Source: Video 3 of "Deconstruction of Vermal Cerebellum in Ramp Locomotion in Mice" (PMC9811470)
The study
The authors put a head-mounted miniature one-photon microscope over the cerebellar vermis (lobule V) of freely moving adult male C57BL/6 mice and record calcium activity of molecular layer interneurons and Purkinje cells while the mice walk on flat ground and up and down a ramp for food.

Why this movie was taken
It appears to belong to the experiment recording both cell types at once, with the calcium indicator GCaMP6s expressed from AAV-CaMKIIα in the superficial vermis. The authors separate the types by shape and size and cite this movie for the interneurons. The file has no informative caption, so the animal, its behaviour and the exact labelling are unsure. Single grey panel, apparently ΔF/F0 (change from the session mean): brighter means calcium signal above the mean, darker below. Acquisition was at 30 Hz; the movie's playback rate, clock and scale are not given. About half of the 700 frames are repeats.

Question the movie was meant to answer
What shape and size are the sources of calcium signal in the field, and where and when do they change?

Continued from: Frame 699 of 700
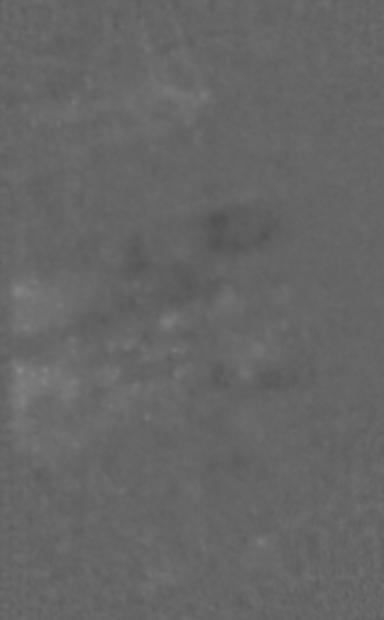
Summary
Molecular layer interneurons receive parallel-fibre excitation and inhibit Purkinje cells; GCaMP6s reports their calcium slowly, blurring spikes together. Times are frame numbers because the playback rate is unknown.

Two separate patches of tissue, each with compact sources in diffuse glow, are active at frame 1. A jump at 23 that reverses by 25 combines a frame-wide contrast change with a left-sided excess. Activity then subsides in a staggered order to a quiet spell near 149, when a cluster beside the central gap stands out. Recruitment resumes by 163 and is widespread by 185, and the second patch then loses more than half its signal by about 250. The main event follows: signal climbs from about 273 to its peak near 353–361, where the second patch's core is more than three times its level at 273. It falls to about half by 437, partly recovers, and reaches a second trough near 590. A weak round follows, strongest in the second patch near 667, and subsides by 699.

Repeated reactivation at fixed positions suggests the same cells receive recurring input, probably from parallel fibres. The overall size of the rise cannot be read as firing alone: the fixed texture of the quiet field grows and shrinks almost in proportion to the patches, so focus or light level probably contributes. Every frame also has the same average, so quiet tissue darkens as the patches brighten. Local groups that depart from this shared trend are the safer evidence. Behaviour is unknown.

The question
Partly answered. The sources are small, compact and mostly round, each roughly one-fiftieth of the field's width, within broader glow; frames 295 and 395 show this best. The shape fits interneuron somata, but without a scale their true size is unknown, and short varicose processes remain possible in places.

They are concentrated in the two patches, with isolated ones below. They change in brightness, not position: active at 1, quiet at 149, strongest near 353–361, nearly silent near 590, largely quiet at 699. No identifiable Purkinje dendritic stripe appears in this view. However, Video 2 of the paper matches this field in position and timing and shows elongated stripes, several lying in the gaps between these sources, such as those at the centre of the large patch. The two movies together probably separate interneurons from Purkinje dendrites in one recording. The absence of stripes here therefore reflects how the view was made, by focal plane or filtering, and not silent Purkinje cells. Repeated frames prevent reliable timing in seconds.

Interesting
1. Local groups quiet in different orders: the cluster beside the central gap stands out at 149 and the far left at 699, while between about 457 and 500 the second patch falls as the central groups hold or strengthen. Input may be routed differently in each round. I am moderately sure the groups differ, unsure why. Correlating motion-corrected traces with gait, then silencing granule cells, would test this.

2. The area above the large patch stays below its mean in the frames shown, with similar compact dark spots at 149 and 699. Video 2 shows a long dark stripe overlapping its upper side, also below the mean in the frames compared. If F0 is the session mean, this tissue, perhaps including Purkinje dendrites, was brighter outside this clip, possibly in another behaviour. Confidence is low, since blood absorption, focus or the fixed frame average could contribute. The full session, with a calcium-independent reference channel, would show which.

3. Isolated lower-field sources flash at about 155, in the same step that a set of long stripes brightens there in Video 2. One source is also distinct at 149 and 699, when stripes near it are bright, but barely stands out at 395. They could be interneurons sharing an event with nearby Purkinje dendrites; climbing-fibre spillover onto interneurons is known from other work (PMC7059114). Leakage of dendritic signal into this view is the main alternative. Confidence is low. Comparing unfiltered fluorescence at both sets of positions, then stimulating the inferior olive, would test this.

